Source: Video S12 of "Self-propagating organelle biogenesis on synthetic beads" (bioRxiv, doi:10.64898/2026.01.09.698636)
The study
The authors inject 1 µm magnetic beads coated with an anti-GFP nanobody into living early Drosophila embryos, which are syncytial (many nuclei and centrosomes dividing nearly synchronously in one cytoplasm). The beads capture whichever GFP-tagged centrosome protein the embryo expresses. A magnet draws them to the cortex, where they can be compared with the embryo's own centrosomes.

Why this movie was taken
It is one of a series testing individual centriole assembly proteins. This embryo expresses Asl-GFP (fly Cep152) from the ubiquitin promoter (label "Asl", green) and Jupiter-mCherry, a microtubule marker (label "MTs", magenta). Asl-GFP is on the beads and also marks centrioles. Single merged panel, centred on a cluster of beads; the black asterisk marks the centre of the view. The methods describe spinning-disk maximum projections of 41 planes, 0.5 µm apart. The clock (min:s) runs from 00:00 to 20:30, about 30 s per frame (inferred from the frame count); 00:00 is about 15-30 min after injection. Scale bar 5 µm.

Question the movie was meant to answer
What, if anything, happens at and around Asl-coated beads over time, and how does it compare with the embryo's own centrosomes?

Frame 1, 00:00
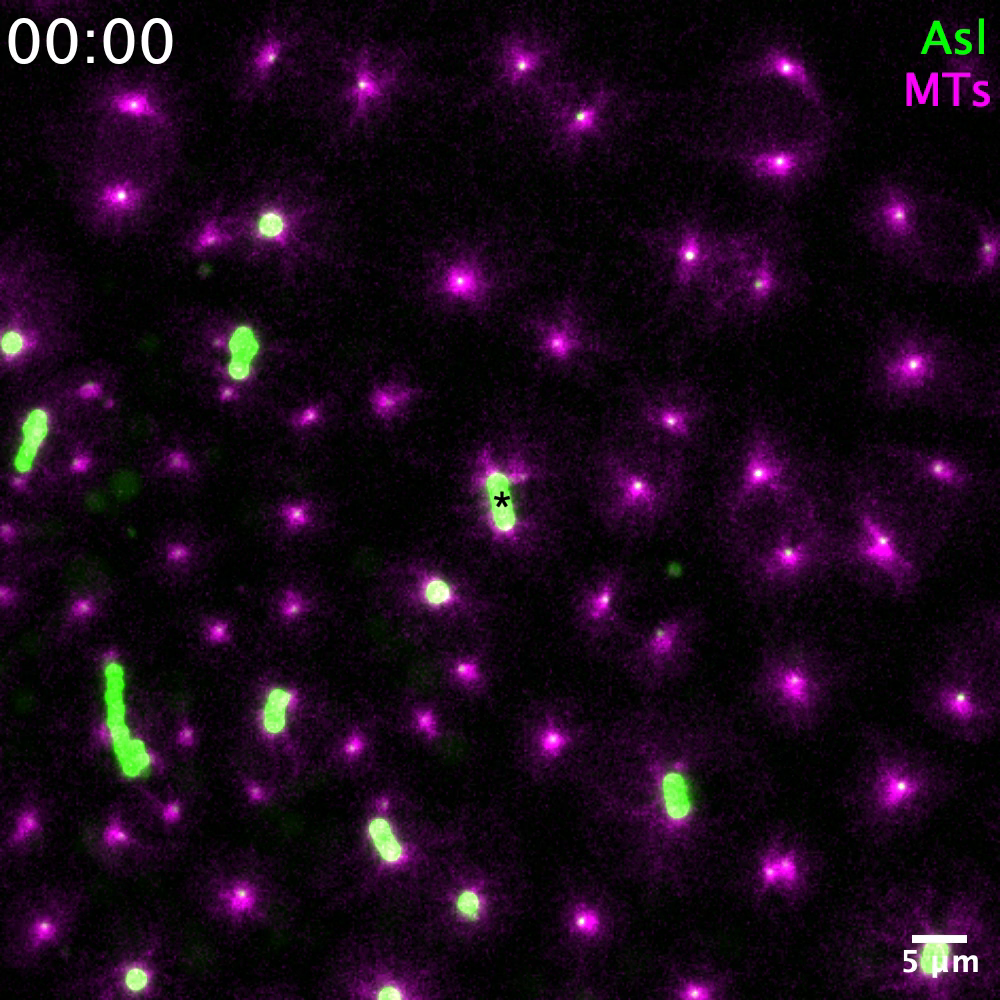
The early fly embryo is a syncytium: its nuclei share one cytoplasm, and each normally carries centrosomes that duplicate once per cycle, separate and organise the spindle. Each centrosome has centrioles at its core, surrounded by pericentriolar material that nucleates microtubules. Asl sits on the outer part of mature centrioles. From other work, it recruits Plk4, the kinase that starts centriole duplication, and also helps bring in pericentriolar proteins such as Cnn and Spd-2. The beads present Asl on a surface with no centriole beneath it, testing how much of this pathway Asl alone can start.

The embryo is probably in interphase or early prophase: several centrosome pairs flank faintly outlined, rounded nuclei, and no spindle is visible. Most of these centrosomes show a compact Asl dot inside a radial aster marked by Jupiter. Single beads and short chains already have microtubule signal around them, patchy and often strongest at chain ends, as on the central cluster; the longest chain has little for its size. Small asters also lie near beads and are crowded on the bead-rich side, many without an obvious Asl dot. They could be displaced or free centrosomes, or organising centres derived from beads; one frame cannot tell.

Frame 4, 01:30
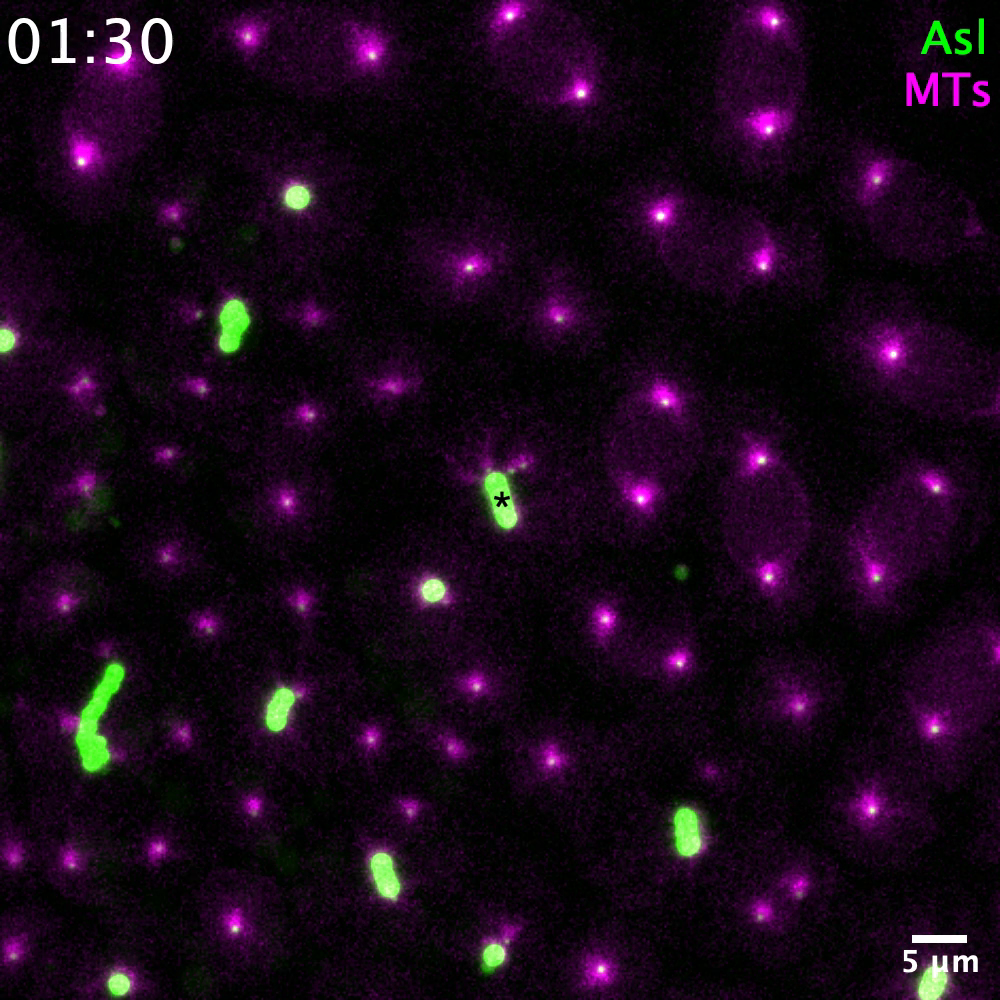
The embryo is moving from prophase into mitosis. Over the last 30 s, Jupiter haze has filled the oval nuclei, which now lie between centrosomes at opposite poles. Their envelopes have probably become permeable, letting in soluble tubulin and Jupiter, although no spindle fibres are visible yet. The long astral rays have also faded, leaving compact asters, as expected if rising Cdk1 activity makes microtubules shorter and more dynamic.

The bead-associated arrays weaken too: one single bead has lost about half of its halo. The central chain keeps a tuft of short microtubules at one end, and beside it sit two Asl points in a row, about 1 and 2 µm from the chain, the outer one with its own microtubules. Its activity is therefore local rather than spread over the Asl coat, and Asl marks the sites.

The small asters on the bead-rich side persist with no nuclei between them, and several now show faint Asl points. This favours centriole-containing organisers over acentriolar ones, but their origin remains unresolved. No focus is clearly seen leaving a bead.

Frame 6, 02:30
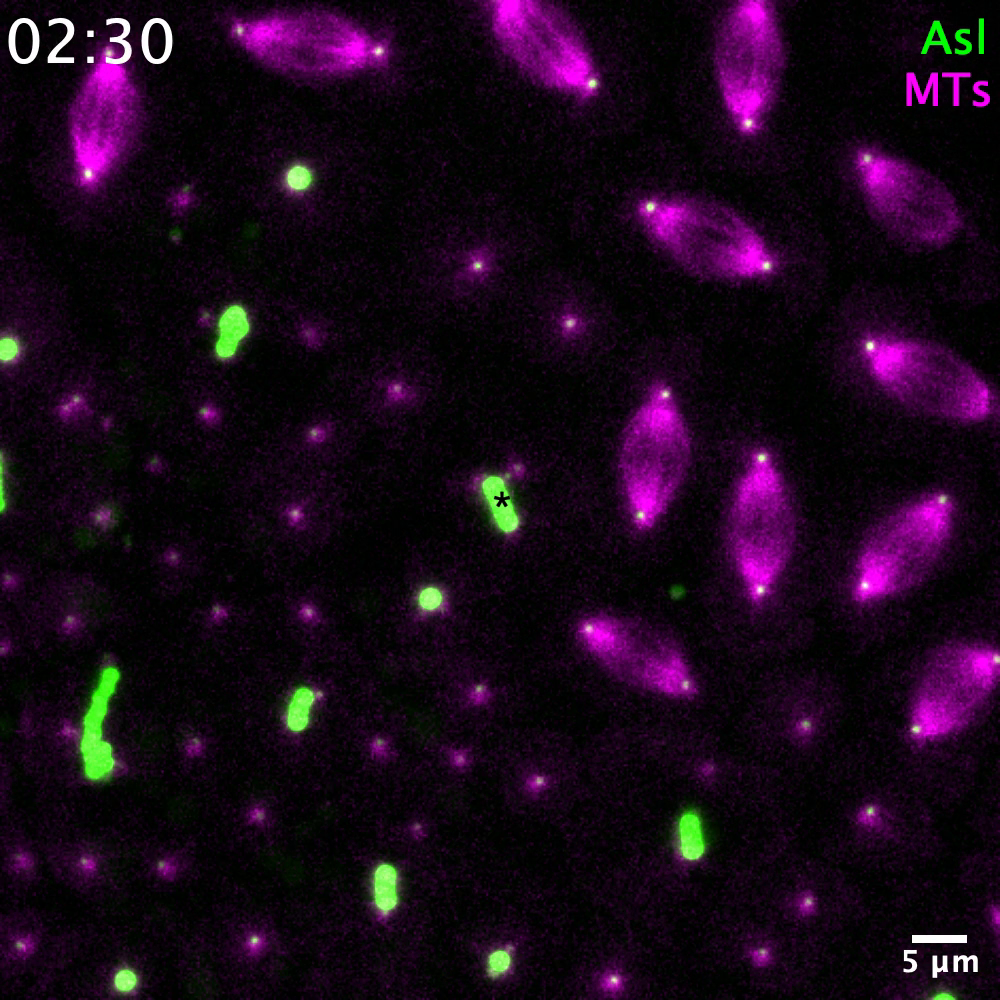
The nuclei on the bead-poor side have built bipolar spindles within a minute. Microtubules first spread inward from both centrosomes into the nuclear space, then filled it, so each spindle now tapers to poles capped by compact Asl dots. The poles have also moved slightly apart. This is probably prometaphase to early metaphase, though unlabelled chromosomes prevent exact staging. In other work, chromatin-derived RanGTP and augmin-dependent branching amplify spindle microtubules, which could explain such rapid growth here.

The free asters do the opposite: they dim and shrink, form no spindles, and many show clearer Asl points. That strengthens the case that they contain centrioles, without proving it. Lacking chromatin, they probably miss this amplification; competition for tubulin may add to the loss.

The Asl beads follow the free asters. The central chain has lost most of its radiating tuft, yet the two Asl points beside its end stay in place, about 1 and 2 µm from the surface, and no bead serves as a visible spindle pole. Microtubule-organising activity at the beads therefore stays weak and local in mitosis, while the Asl-positive structures that carry it persist.

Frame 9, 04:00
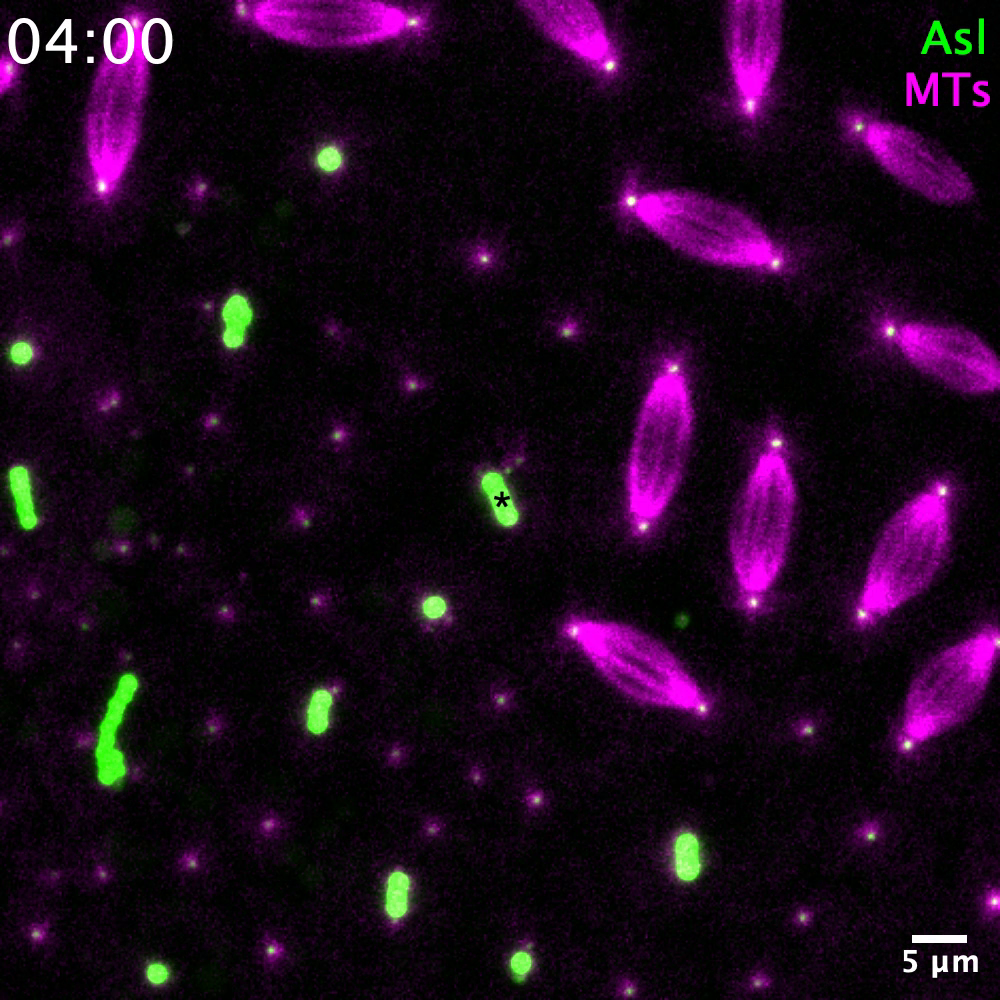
The spindles are lengthening steadily and narrowing, with poles about 11-12 µm apart becoming about 14-15 µm apart. Microtubules within them have sorted into distinct lengthwise bundles, and faint astral rays return around several poles by 04:00. Together these suggest late metaphase passing into early anaphase. In other fly embryos, sliding of overlapping microtubules by kinesin-5 drives pole separation, while falling Cdk1 activity lets asters regrow. Without labelled chromosomes, anaphase onset cannot be confirmed.

The free asters remain small Asl points with little microtubule signal and do not assemble spindles, supporting the idea that proximity to chromatin matters.

The Asl beads still build no broad aster, but Asl-positive points stay beside several of them. The two beside the central chain have hardly moved during mitosis, at about 1 and 2 µm, and a fainter one sits close against the other side of the same end. The single bead below carries two more. Staying put while microtubules come and go suggests a physical attachment to the bead, as a daughter centriole is held by its mother; captured centrioles would look the same.

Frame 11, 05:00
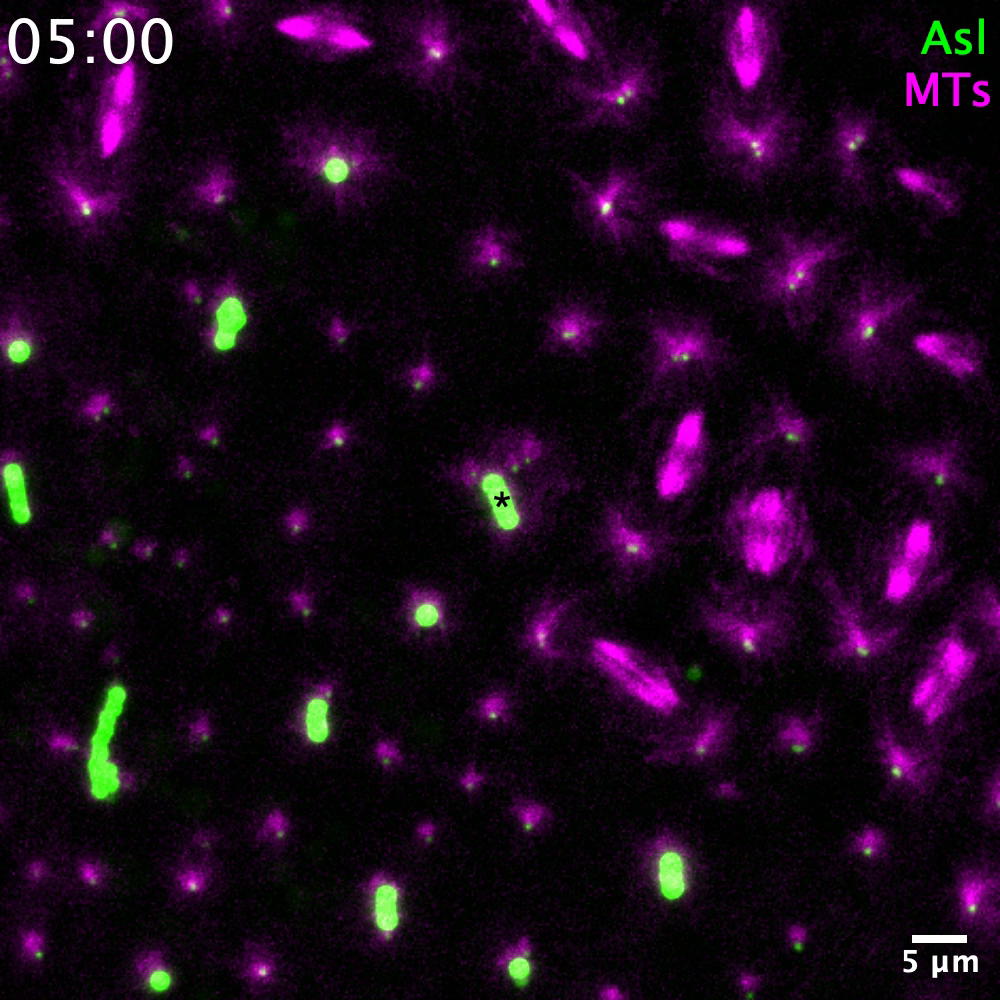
The embryo is leaving mitosis, and the whole cytoplasm becomes permissive for asters again. Spindles lengthen fastest first, from about 14-15 µm to 17-18 µm by 04:30, then barely further as they come apart by 05:00. Dense two-lobed midzone bundles remain between the poles, as expected of antiparallel central spindles in late anaphase to telophase. The dark gaps between bundles and asters are probably where daughter nuclei re-form. Several poles now show paired Asl dots. In earlier work on these embryos, daughters gain Asl only as they part from their mothers at the end of mitosis (PMC4046630), so the doubling probably reports disengagement and Asl loading together.

Free asters regrow simultaneously without chromatin, pointing to a global signal, probably falling Cdk1 activity, plus tubulin released from spindles.

Asl beads respond too. One single bead, with short rays at 04:30, now carries a broad radial aster rivalling those of centrosomes. The central chain regains microtubules around one end, and the Asl points held there since prophase begin to step away, from about 1 and 2.2 µm to 1.5 and 2.8 µm. The longest chain stays nearly bare. Beads thus follow the cell cycle, unequally, and their Asl points move just as centrioles disengage.

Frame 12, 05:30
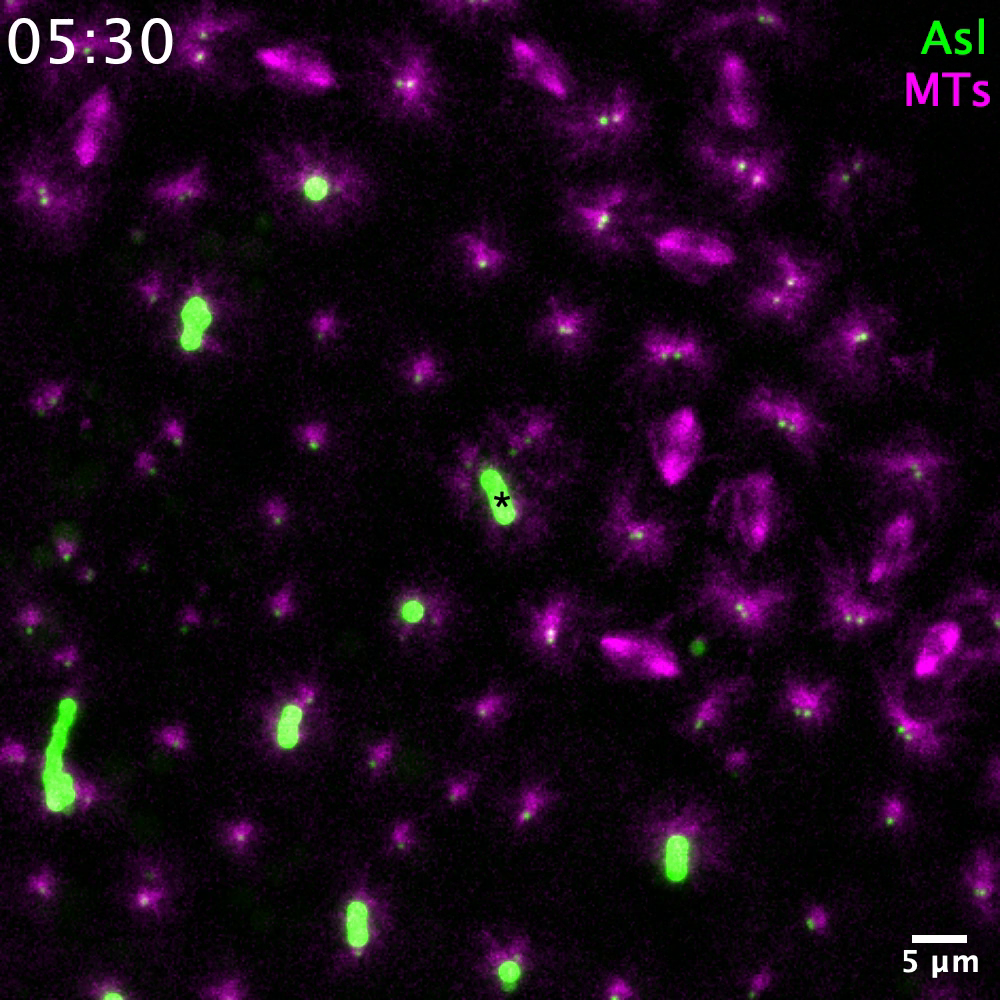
The embryo is moving through telophase, and its centrosomes are already splitting for the next cycle. Several Asl pairs widen from roughly 1 to 2 µm within stretched asters, so disengaged centrioles are probably being pushed apart, in other systems largely by kinesin-5. Central spindles shorten from about 8-10 to 7-8 µm and some dim, as their microtubules probably disassemble from the ends. Arcs of microtubules around dark gaps fit re-forming daughter nuclei.

Free asters mostly keep single Asl points. They and the neighbouring beads are carried outward together by up to about 4-5 µm, more than the central chain, suggesting bulk cytoplasmic or cortical flow, which in other fly embryos accompanies mitotic exit.

The central chain now releases the Asl points it held through mitosis. The two on one side go from about 1.5 and 2.8 to 2.4 and 4.1 µm from its surface within 30 s, each associated with microtubules, and two fainter ones stand clear on the other side. The single bead below parts from two Asl-marked foci in the same way, and the longest chain has a small tuft at its clumped end. Departure in step with centriole splitting fits daughters disengaging from a mother-like surface.

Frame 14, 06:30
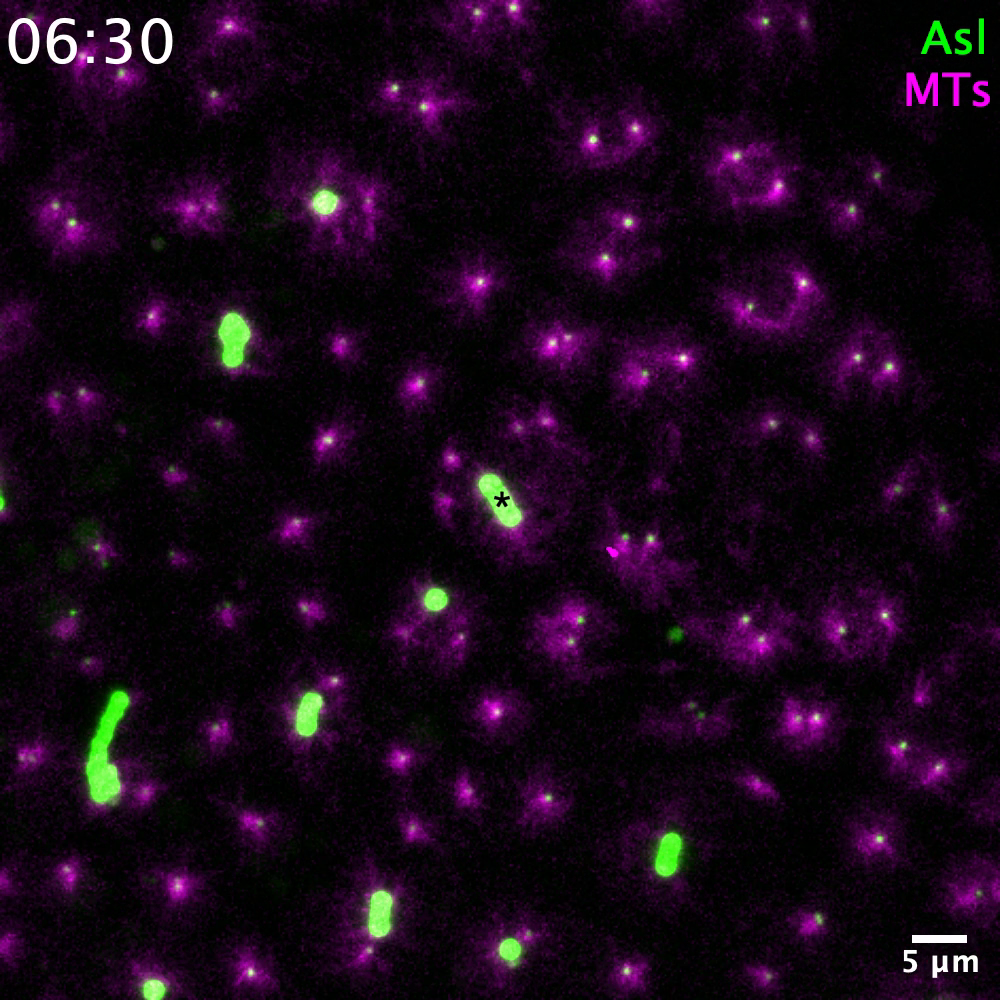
Centrosomes finish splitting as the embryo enters the next interphase. Central spindles dim within 30 s and are almost gone by 06:30, while many Asl pairs move apart from about 2 to 4-5 µm. Several sit on opposite sides of microtubule-lined dark spaces, probably newly formed nuclei whose envelopes they now migrate around. A few free asters also show split Asl points, but most still look single.

Bead-derived foci keep moving away at the same time. The two Asl points released on one side of the central chain reach about 5 and 7 µm from its surface, and the pair on the other side goes from about 1.5 to 3.4 µm, each gathering a small aster of its own. Two Asl-marked foci separate likewise from the single bead below, and the longest chain's tuft moves from roughly 2 to nearly 4 µm away. These are probably centrioles disengaging from beads, as daughters leave mothers, with microtubule motors pushing. Release could also help explain the surplus free asters nearby. Previously captured centrioles remain possible, since their birth was not seen. The longest chain's coat stays largely bare, so activity leaves with the foci.

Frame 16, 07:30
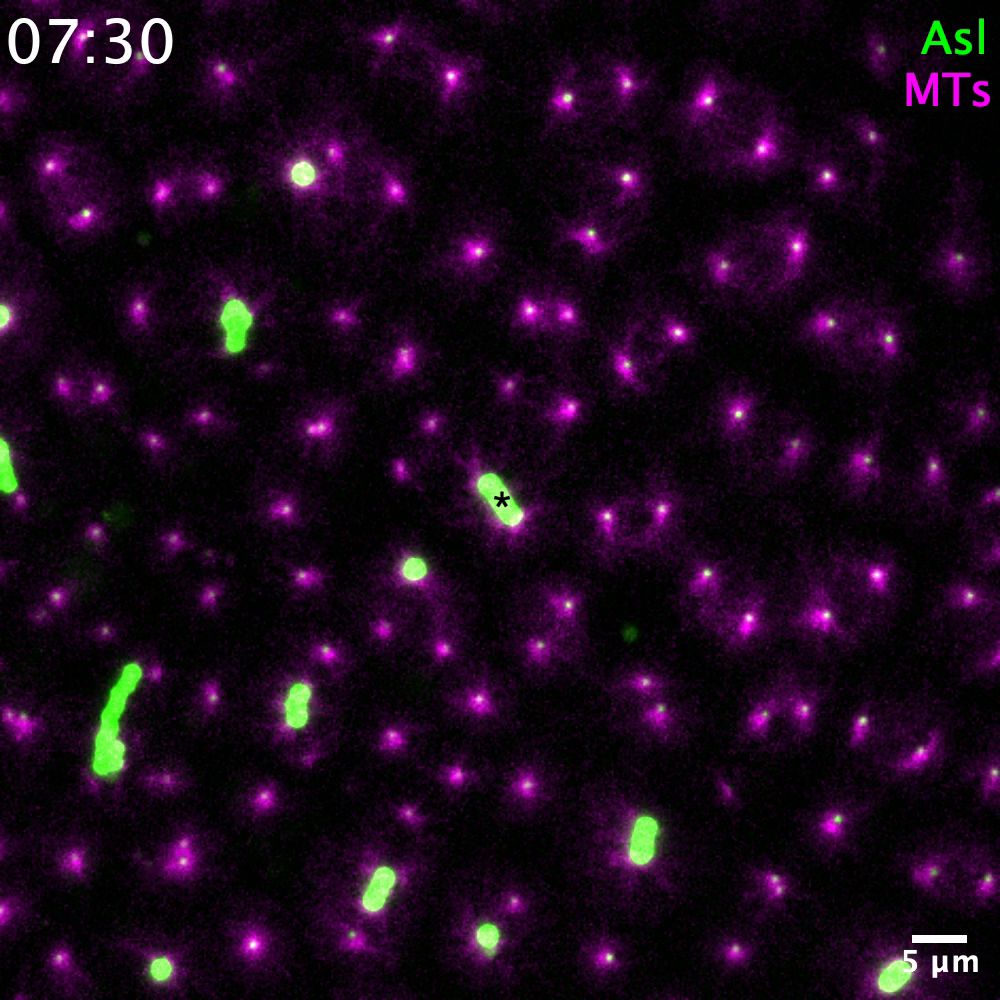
The embryo is now in early interphase, and its centrosomes keep migrating around new nuclei. Asl pairs widen from about 2-5 µm to 5-7 µm, several bordering dark nuclear spaces rimmed by microtubules, and the last midzone remnants vanish. Some free pairs also split, though they generally stay closer, perhaps because they lack a nuclear envelope to travel along.

Bead-derived foci keep travelling rather than falling back. Four small asters spread from the central chain, from about 4-8 to 8-10 µm away, and the two below the nearby single bead go from roughly 4 to 6-8 µm. Several other beads also part from a focus. Multiple foci per bead, leaving in step with centriole disengagement, favour centrioles made on the Asl surface over chance capture, though their assembly was not seen.

The beads do not all fall silent: the central chain and another short chain regain close-fitting microtubule halos, so activity does not leave entirely with the foci. Further attached centrioles or newly recruited pericentriolar material could explain this.

